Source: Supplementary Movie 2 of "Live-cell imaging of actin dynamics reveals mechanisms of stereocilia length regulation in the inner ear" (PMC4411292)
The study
The authors culture utricles (balance organs) from postnatal day 2–5 C57Bl6/J mice, transfect them by gene gun with EGFP-β-actin, and film hair cells to test how actin behaves in stereocilia, the actin-filled projections of the hair bundle.

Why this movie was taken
It collects cells the authors placed in one behaviour class (first of two groups). The montage has about 20 boxes, each a separate region, shown in grey; signal is EGFP-β-actin. Each box is a maximum projection of a spinning-disc z-stack (138 planes, 0.4 µm apart). Stacks were taken hourly for 62–92 h, with cultures mounted 24 h after transfection. No clock or scale bar is visible. Contrast was normalised for every frame, so brightness cannot be compared over time. Some boxes are black by the last frame, probably because recordings differ in length.

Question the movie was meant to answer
Where is EGFP-β-actin in each cell and its projections over time, and does their shape or length change?

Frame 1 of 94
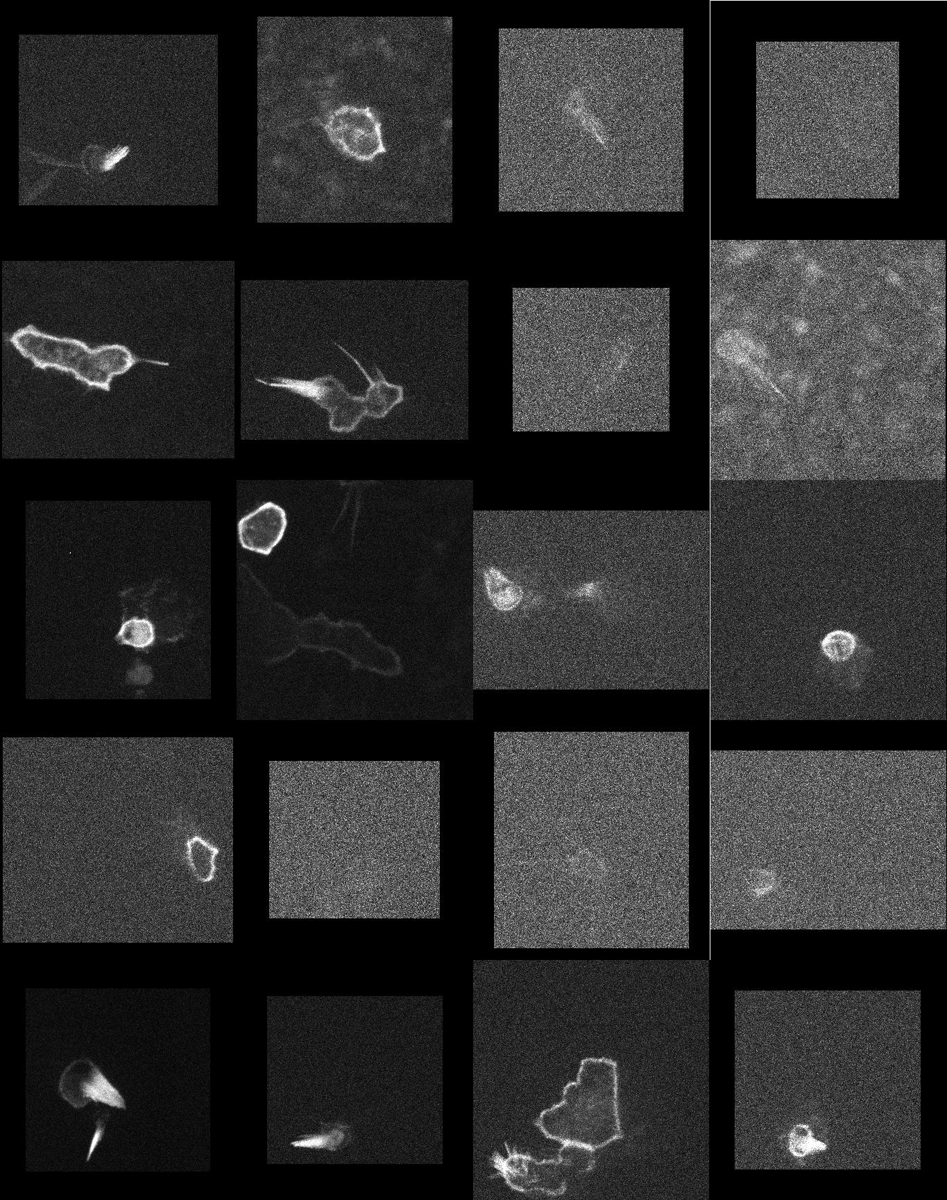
The mouse utricle is a balance epithelium in which hair cells, separated by supporting cells, detect head motion. Each hair cell carries a bundle of stereocilia, stepped in height and stiffened by cores of parallel, crosslinked actin filaments, with barbed ends at the tips. The cores are rooted in an actin-rich cuticular plate, and a cortical actin belt rings the cell at its junctions. About half of the mouse utricle's hair cells are born in the first postnatal week [PMC11996748], so cultures of this age should hold bundles at many stages. EGFP-β-actin can mark polymer built after transfection as well as unpolymerised monomer, so filming it for days tests where actin is added and whether projections change length.

About a day after transfection, the cells are already in different states. Several carry tapered bundles labelled along much of their length, not only at the tips. Because existing cores are very stable and new actin enters at tips or around the shaft [PMC12215623], this suggests that these stereocilia have been lengthening or thickening since transfection. Others label mainly at the cortex, as polygonal or lobed outlines; these may be supporting cells or hair cells without a labelled bundle. One elongated cell bears a single thin process, and a lobed one has a long, slender projection beside a bundle; their identity is uncertain. A few regions barely rise above noise, probably because expression is still low.

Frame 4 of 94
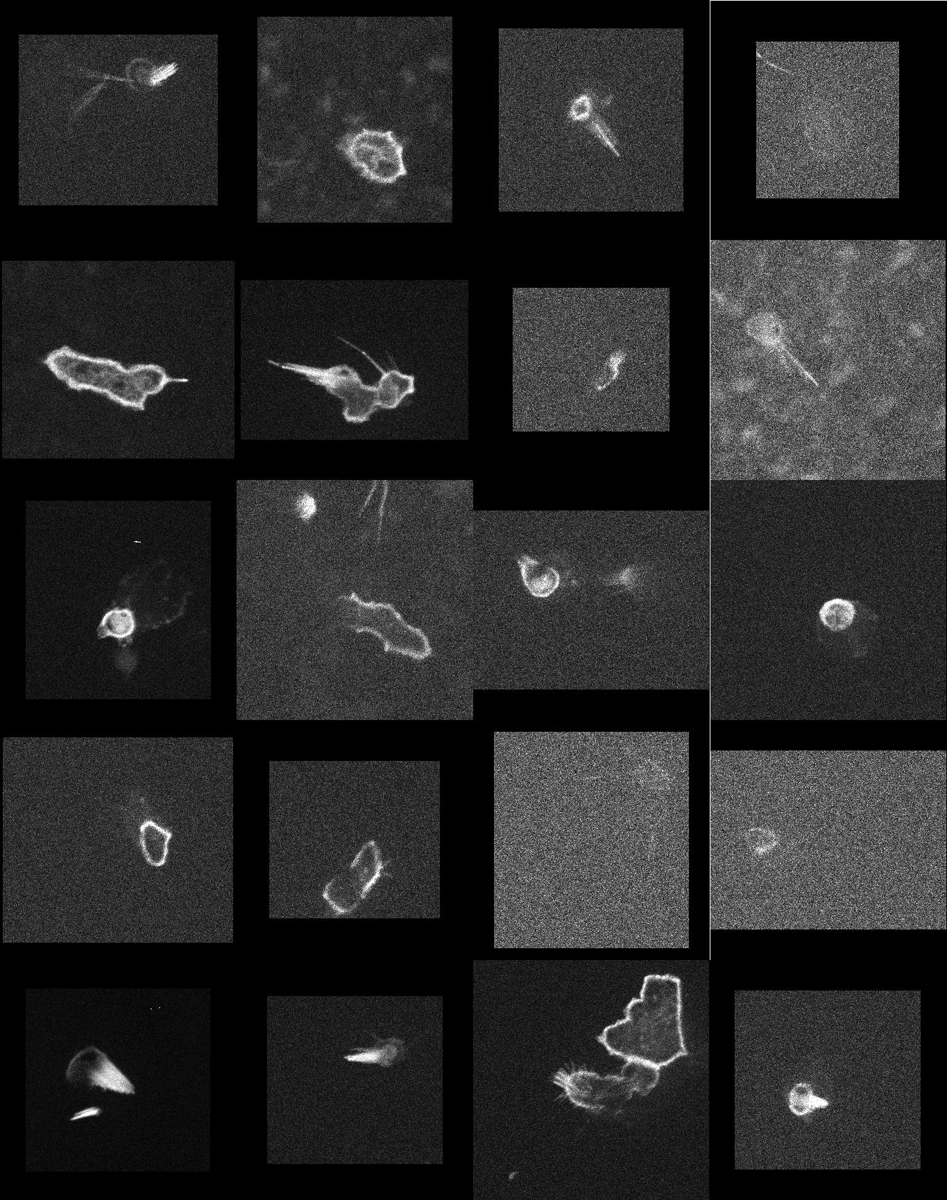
Over these roughly three hours, EGFP-β-actin becomes easier to resolve in several weakly labelled cells: one that was lost in noise now has a cortical outline with short side projections, and another shows a ring beside a tapered bundle. Rising expression, with new monomer joining cortical filaments and stereocilia, would explain this, but tissue drifting into the imaged depth would too.

The strongest bundles stay coherent as their cells shift, so the crosslinked cores show no obvious disassembly. One bundle beside a larger one swings and looks shorter, probably tilting. The elongated cell's single process also shortens in projection, by retraction or tilt.

One polygonal cell goes from a complete cortical ring to a partial ring, then a compact patch. This could be constriction or extrusion, but the neighbouring elongated cell and adjoining outlines lose signal from the same side, so I favour that side of the epithelium leaving the imaged volume.

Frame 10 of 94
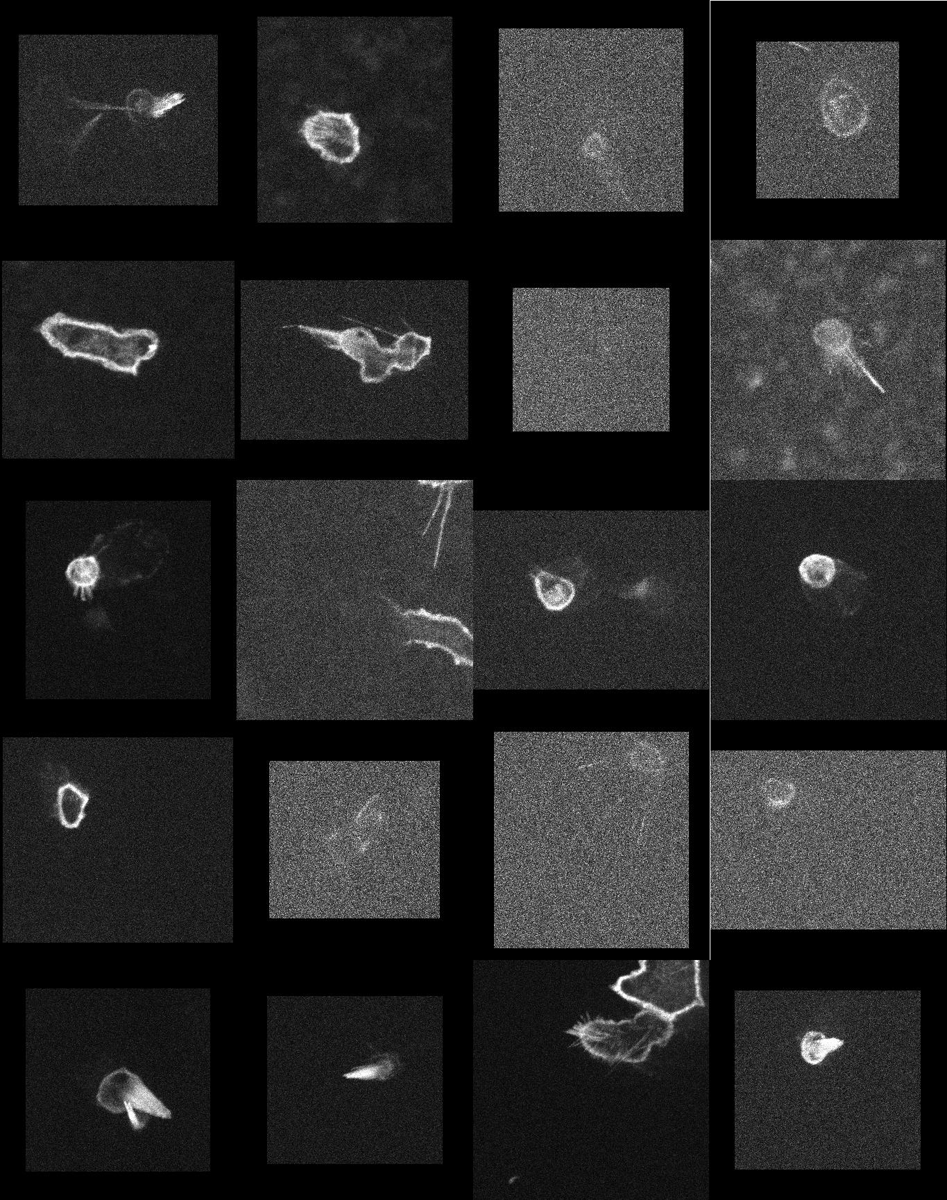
Over about six hours, the stereocilia cores hold together while more labile actin structures at the cell edge turn over. The elongated cell's single process shortens in steps to a nub and then disappears, while its cortical outline barely changes; that favours retraction over tilt, as expected if filaments in a filopodium-like process lose polymer. Meanwhile, a round, strongly labelled cell gains several short prongs along one side. They may be new microvillus-like projections built from cortical actin, though rotation of the cell could also reveal them.

Established bundles keep their tapered form as cells drift, and the small bundle that swung earlier now lies against the larger one with no clear loss of substance.

The elongated neighbour of the lost polygonal cell partly disappears and then regains its sides, supporting tissue movement in depth. Two cells turn suddenly faint in the last hour but keep recognisable outlines, so abrupt actin loss is unlikely; focus or illumination probably changed.

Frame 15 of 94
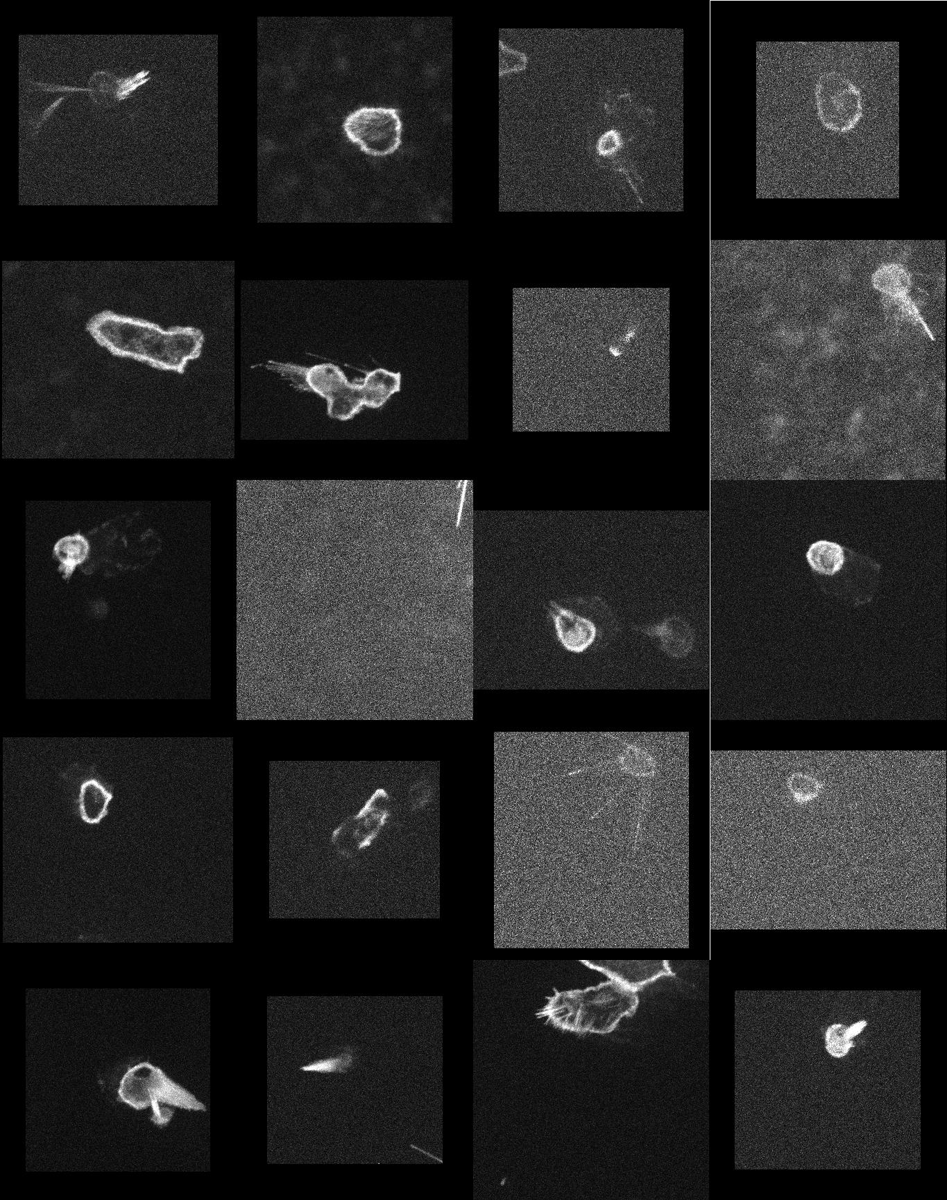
EGFP-β-actin is building up in weak expressers while the hair-cell bundles keep their tapered form. A small apical-looking ring sharpens above a thin process, with a larger faint outline emerging beside it, and two specks appear in a region whose faint outline vanished a few hours after the start. Rising expression probably contributes, although the last cell looks at least as likely to be returning into depth. One faint cell now shows three long, slender processes; these were partly visible before, so I would not call them new growth.

Projections mostly rearrange, but some also extend. One small tapered bundle turns steadily over its cell and reaches about a fifth further, by elongation or by leaning into the imaging plane. The lobed cell's bundle splays into separate strands over the last three hours, perhaps because the links between them loosen or the view tilts, and short prongs begin to show below it. The round cell's separate prongs gather into a short tuft without losing reach; with its faint body extending the opposite way, this may be a hair cell's apex, making the prongs possible nascent stereocilia rather than ordinary microvilli.

The elongated cell grows no replacement process, which fits retraction. The cell beside the paired straight processes drifts out of its box rather than losing actin.

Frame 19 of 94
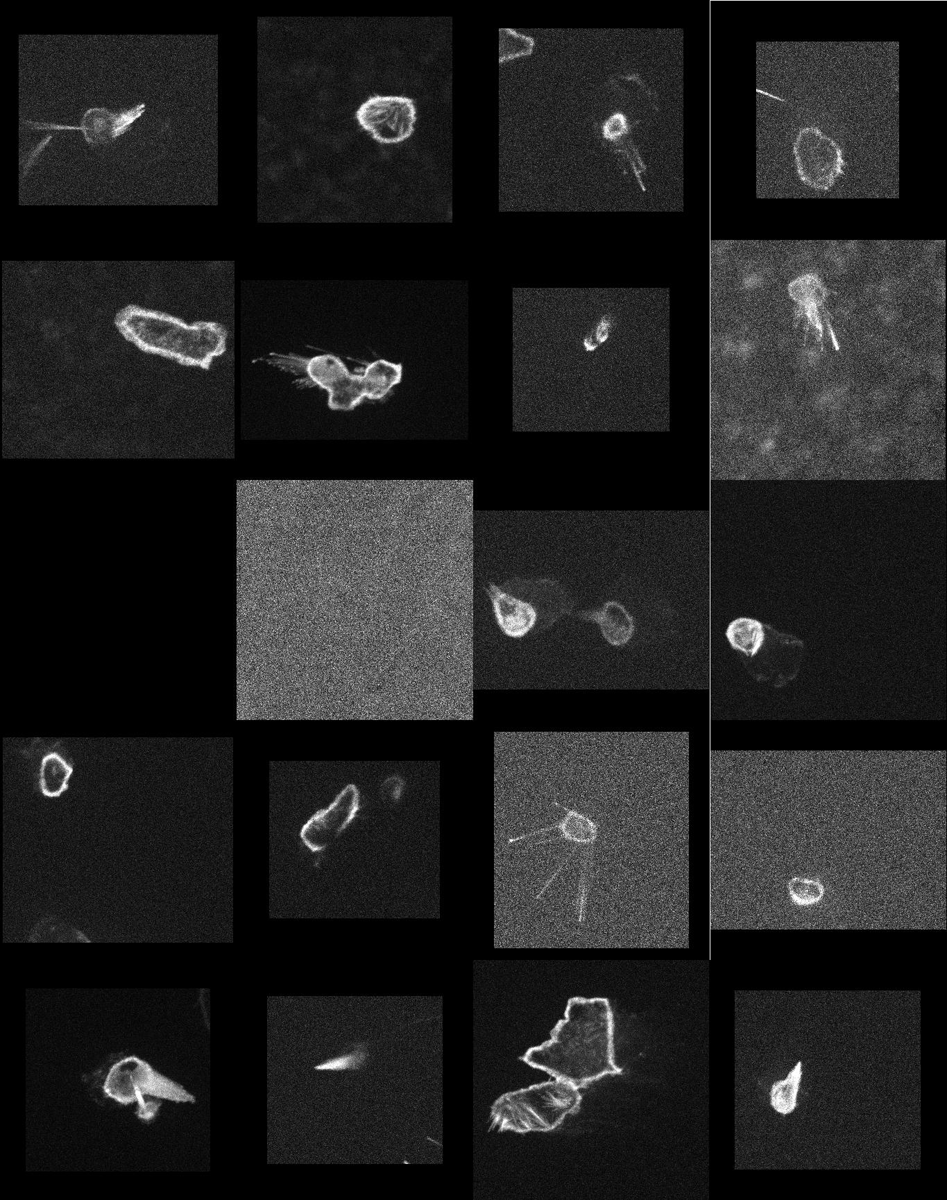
Hair cells are building or extending bundles while cortical actin elsewhere is reorganised. A round cell that showed only an apical ring with fine texture now carries converging ribs that make a small peak at its margin, probably stereocilia of a young bundle coming together, though tilt would help reveal them. The bundle that has been turning reaches about a tenth further, and the process below the small ring also lengthens slightly while the ring's size stays the same. The lobed cell's short prongs below its splayed bundle become clearer. Each change is small over four hours.

The rounded cortical cell develops sharper straight cables across its interior, which suggests that filaments are bundling or gaining tagged actin beneath its surface. The spiny polygonal cell keeps similar transverse cables and marginal spikes, and its angular neighbour, now fully in view, has a mostly peripheral actin belt; these may be supporting cells or cells at an early stage of hair-cell differentiation.

The two isolated specks resolve into a small elongated outline, by tagged actin accumulating or the cell returning into depth. One hair cell's process opens into several strands, by splaying, tilting or new strands taking up label. The three long, slender processes persist at similar length, unlike the process that retracted. Several cells jump together in the last hour, so this is stage repositioning, not migration. The round tufted cell's recording goes blank, which says nothing about its survival.

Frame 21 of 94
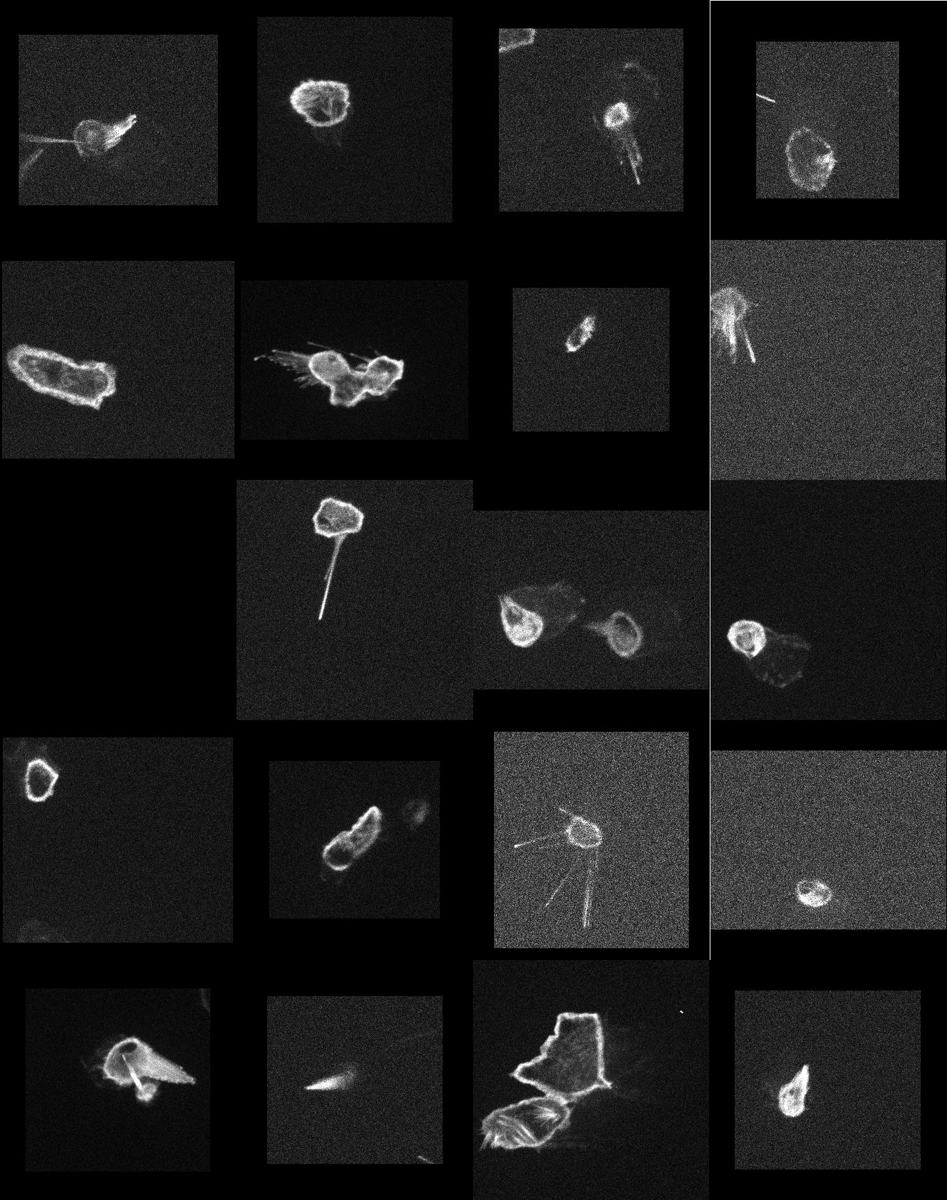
The supporting-type cells keep remodelling their cortical actin while the long stereocilium-like processes stay intact. The oval cell concentrates EGFP-β-actin at one margin, first as a brighter edge and then, in the last hour, as a patch reaching inward. This could be local assembly or bundling of cortical filaments, though surface projections folding into view would look similar. The spiny cell's transverse cables remain and look more curved, and one elongated cell pinches into a two-lobed outline within an hour, either by cortical contraction or by tilting.

The region that had emptied to noise now holds a polygonal cell with a long process and a finer strand beside it. This is probably the cell that drifted out earlier, because other cells jump in the same hour, as expected when the stage is recentred. Its reappearance supports drift over actin loss and suggests its process survived. The three slender processes and the tapered bundles show no clear length change.

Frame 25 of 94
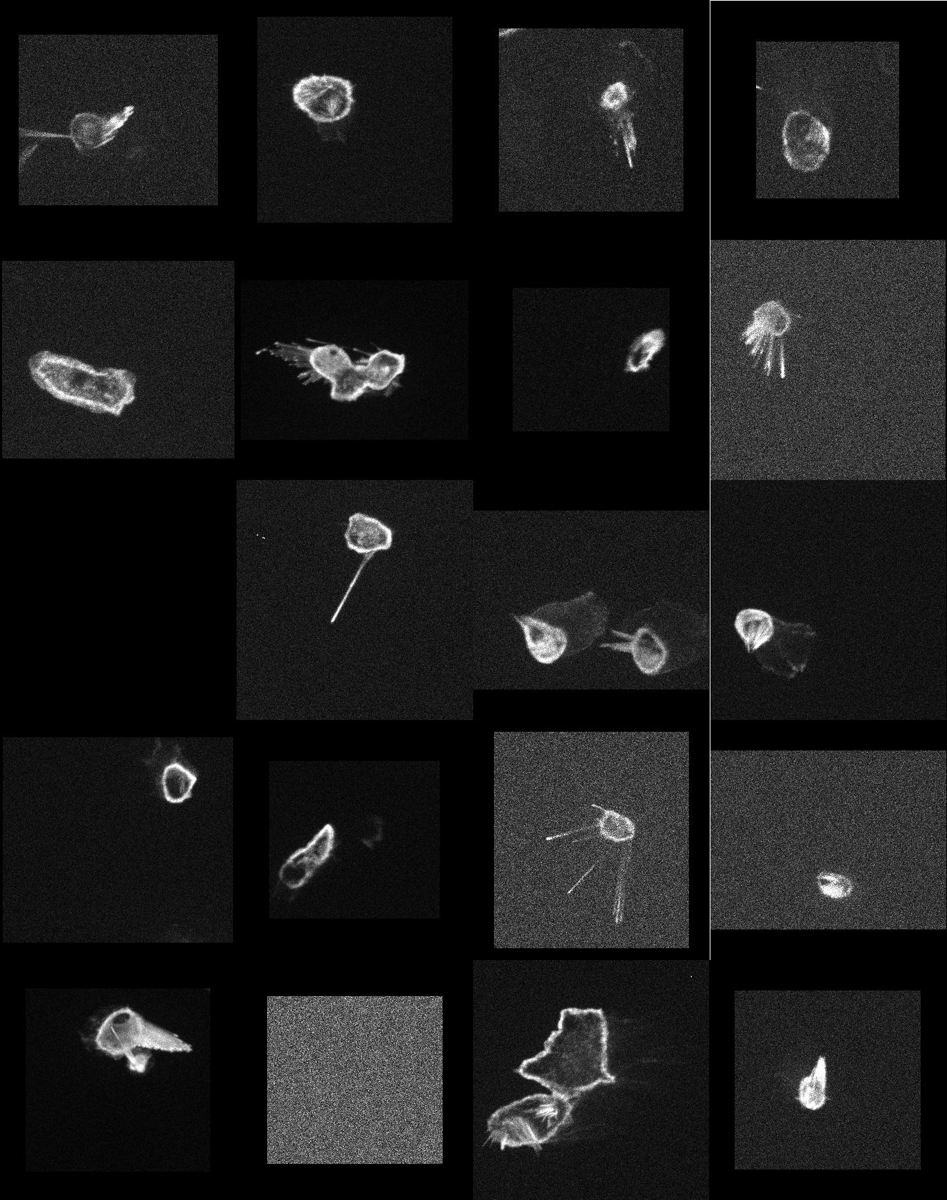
Young bundles keep extending over these four hours while the longest processes hold steady. In the round cell with converging ribs, the strands draw together into a cone that now projects past the apical margin, as expected if nascent stereocilia are lengthening and gathering. In the paired hair cells, one tapered projection separates into two strands and also reaches further, while the apical ring below it stays similar in size; growth is therefore likelier than tilt alone. In the cell with three slender processes, each tip stays about as far from the cell body as before, although the cell has drifted.

The spiny cell's curved cables condense on one side, and on the other a small focus resolves into short, parallel rods spreading from one point. This looks like a tuft of surface projections starting to form, though contraction or re-crosslinking of cortical filaments remains possible. The oval cell's inward patch persists for three hours, then looks more diffuse along the margin, so it may have been transient.

The fan-like cell reveals more strands as it comes fully into view, which does not require new stereocilia. A tapered bundle disappears within one hour, leaving only noise, just as another cell jumps across its field. Displacement is therefore likelier than disassembly of the bundle.

